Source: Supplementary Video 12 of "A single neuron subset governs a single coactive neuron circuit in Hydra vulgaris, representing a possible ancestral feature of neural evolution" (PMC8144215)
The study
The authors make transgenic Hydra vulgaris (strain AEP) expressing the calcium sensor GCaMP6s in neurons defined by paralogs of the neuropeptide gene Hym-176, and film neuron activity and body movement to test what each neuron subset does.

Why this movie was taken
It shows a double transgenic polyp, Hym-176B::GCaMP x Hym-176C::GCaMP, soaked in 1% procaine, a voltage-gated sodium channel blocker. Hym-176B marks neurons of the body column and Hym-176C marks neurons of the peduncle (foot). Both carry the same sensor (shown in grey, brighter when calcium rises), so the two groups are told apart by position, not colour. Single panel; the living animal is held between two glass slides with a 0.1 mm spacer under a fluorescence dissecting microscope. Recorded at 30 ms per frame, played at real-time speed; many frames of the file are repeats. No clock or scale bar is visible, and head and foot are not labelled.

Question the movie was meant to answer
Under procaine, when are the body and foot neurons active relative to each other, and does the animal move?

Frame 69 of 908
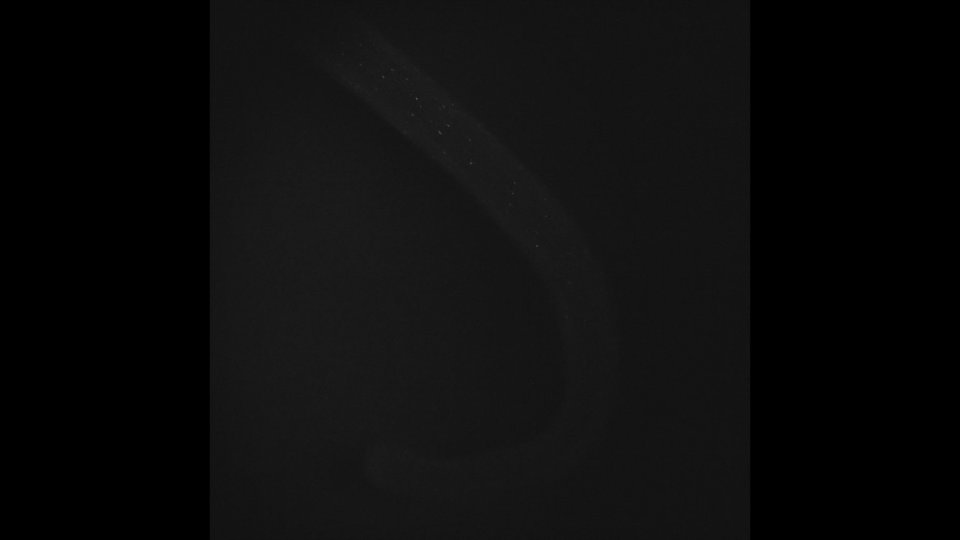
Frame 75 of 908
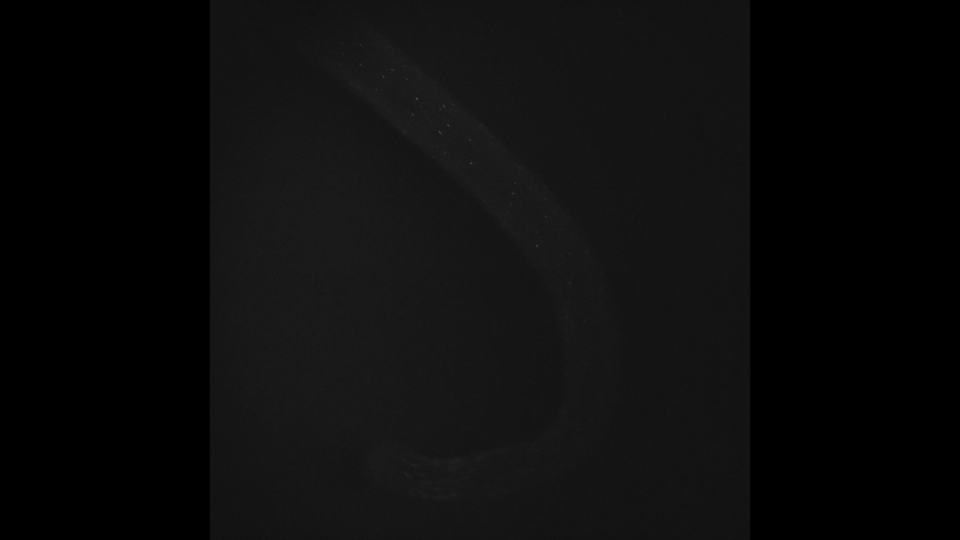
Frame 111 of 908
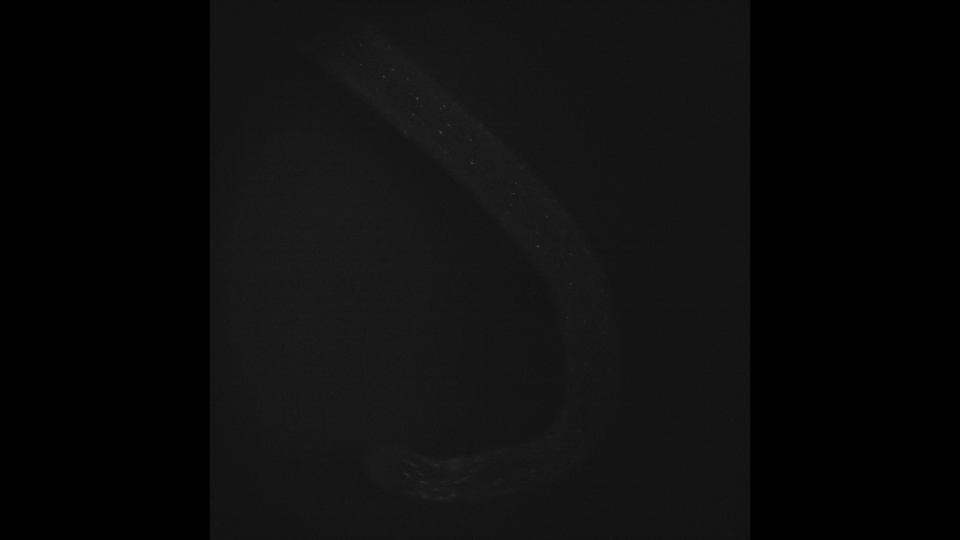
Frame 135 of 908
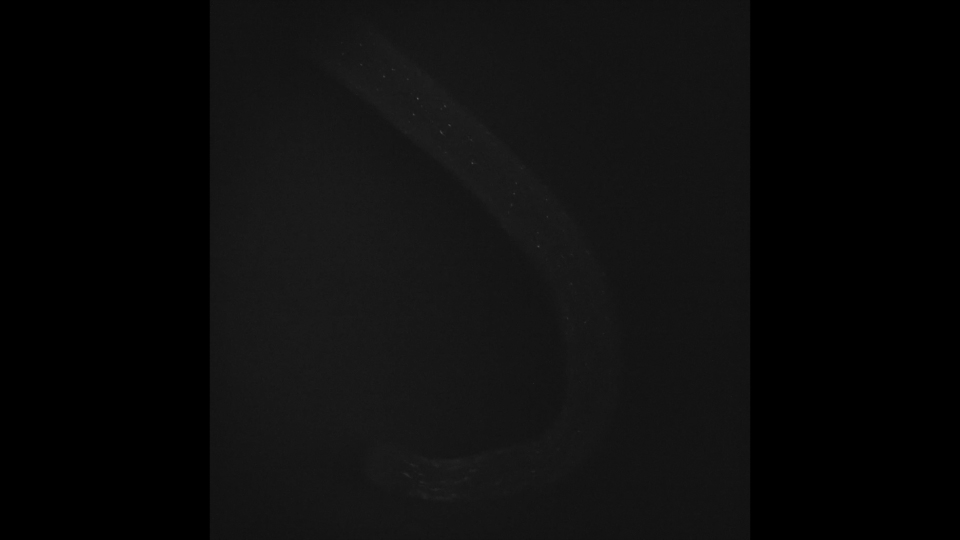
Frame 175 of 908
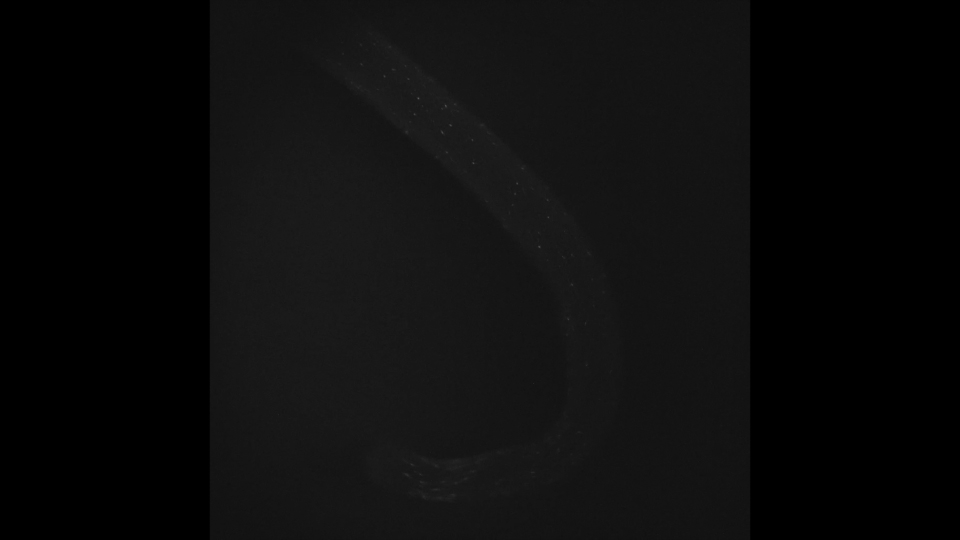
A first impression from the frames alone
Seven full volleys in both neuron groups without shortening of the column. Seen in frames: the peduncle reaches nearly the same peak each time, yet the column keeps its length and bend and the foot tip stays put. Established: in Hydra, synchronous firing of this kind normally comes with contraction, and procaine blocks sodium channels. Inference: the drug separates neuronal calcium activity from muscle shortening, at transmitter or peptide release, or in the epithelial muscle's own excitation. It is unexpected that a sodium-channel blocker spares network firing while movement is lost. The calcium rises could also be weaker than they look, because GCaMP6s does not report spike number.

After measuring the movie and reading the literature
Drugged Hydra neurons keep firing without contraction
In one Hydra soaked in procaine, body and foot neurons light up together seven times with no twitch following any of the seven, as the authors themselves state; only a slow drift of the body, already under way before the first flash, is seen.

The reader saw body and foot neurons of a procaine-soaked Hydra flash together seven times while the polyp kept its shape. The flashes are real, but the polyp is not quite still. Its middle and lower column slides about 10 px toward the foot and later partly back, stretching the upper column and compressing the bend by about 2% each, with net shortening of 4 px in about 670. This drift ran at the same rate before the first volley as after it, 0.68 against 0.65 px in about 50 frames in 23 cells, so I do not credit it to the neurons.

Seven of seven volleys appear in both groups, with the peduncle 10 to 16 frames behind the upper column. Foot peaks are nearly equal, but body peaks climb from 5.2 to 8.9 grey levels. None of the seven volleys is followed by a step in axial position: -0.01 px at the first, and -0.10 px on average (SD 0.24) at the other six, no more than at random times. The test can see movement: an added 0.5 px step came back as 0.39 px on average. In untreated Movie 11 it found 81 and 110 px at the first two volleys. At volleys 4 to 6 it found only 3 to 5 px, because that polyp was already contracted, so the fair comparison is with its early volleys.

Both untreated movies opened shorten grossly, so the mount does not prevent contraction. Both other procaine movies show volleys without gross shortening. In Movie 13 the upper column slowly widens from 83 to 120 px and narrows again, with no width step above chance at six volleys. Movement is therefore reduced, not abolished, and what moves the tissue is unknown.

That procaine separates neuronal calcium from fast shortening is well supported for this animal. Where it acts is untested: no movie shows the epithelium. Sparing of network firing by a sodium-channel blocker is weak evidence about mechanism at a 1% dose, where selectivity is doubtful (inference). Linalool also stops Hydra contracting, nerve-free polyps included, while epithelial calcium signals persist, but that is another drug.

The source paper already reports the point: treated animals 'stopped contraction but maintained excitation', reversibly. Figures 3F and 4E and Figure S3C plot these spikes. Only a length trace in procaine is missing. The finding is in the source paper, and what I add is a number and a caution about slow drift.

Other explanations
1) The mount prevents contraction. Against: Movies 10 and 11 shorten grossly, and the Methods describe one slide-and-spacer mount for all. 0.03.
2) Volleys in untreated animals also need not shorten the body. For: volleys 4-6 in Movie 11 add only 3-12 px, and the paper notes one excitation without contraction at 33.86 s. Against: those late volleys fall in an already contracted polyp, while the procaine polyp is extended throughout, and extended Movie 11 loses about 84 and 132 px within 50 frames of volleys 1 and 2. 0.05.
3) The volleys are optical. Against: rises are at cell bodies with a body-then-foot delay, the foot tip shows no cell-like rise, and the paper plots the same seven spikes. 0.01.
4) Fewer spikes per volley than normal, so the drive to muscle is too weak. GCaMP6s does not count spikes. Untested, not excluded; 0.25 as a contributor.
5) A slow residual contraction driven by the volleys. For: drift slows and reverses after the last volley; Movie 13 widens over its volleys. Against: here the drift predates volley 1 at the same rate; no locked step in 7 of 7; Movie 13 narrows by 4.9 px after its volley at frame 799 and its six width steps lie within about 2 SD of random times. 0.12. Fluid shift or inner-layer action fits equally well.

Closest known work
Nearest: PMC8144215 (source, opened). Same animal, same claim, including reversibility. Left as new: only a number for the missing movement (no step above about 0.5 px on average) and a note of slow drift.
PMC6812832 (linalool in Hydra, opened at passages). Same: contraction lost, also in nerve-free polyps, while epithelial calcium signals remain. Differs: another drug; epithelial, not neuronal, volleys.
PMC7452734 (neuron and muscle imaging, opened at passages). Same circuit, CB neurons and ectodermal muscle with contraction; no anaesthetic in the passages read.
PMC10770230 (review, opened): no match for Noro or procaine.
PMC3882753 (innexin-2, search abstract only, not opened): fewer contractions after blocking nerve gap junctions.

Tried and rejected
Volley-driven drift: rejected for this movie, since the rate was equal before and after volley 1 (0.68 vs 0.65 px). Contraction step at each volley: none in 7 of 7. Width step in Movie 13: not above chance in 6 volleys. Column edges gave a start of motion too noisy to date; tracked cells replaced them. Half-perimeter masks of a check collapsed or jumped and were discarded. Skeleton lengths in contracted untreated polyps are unreliable, so the major axis is used; it understates length while the polyp is curved. Checks failed or gave nothing. Searches found no other report of procaine in Hydra.

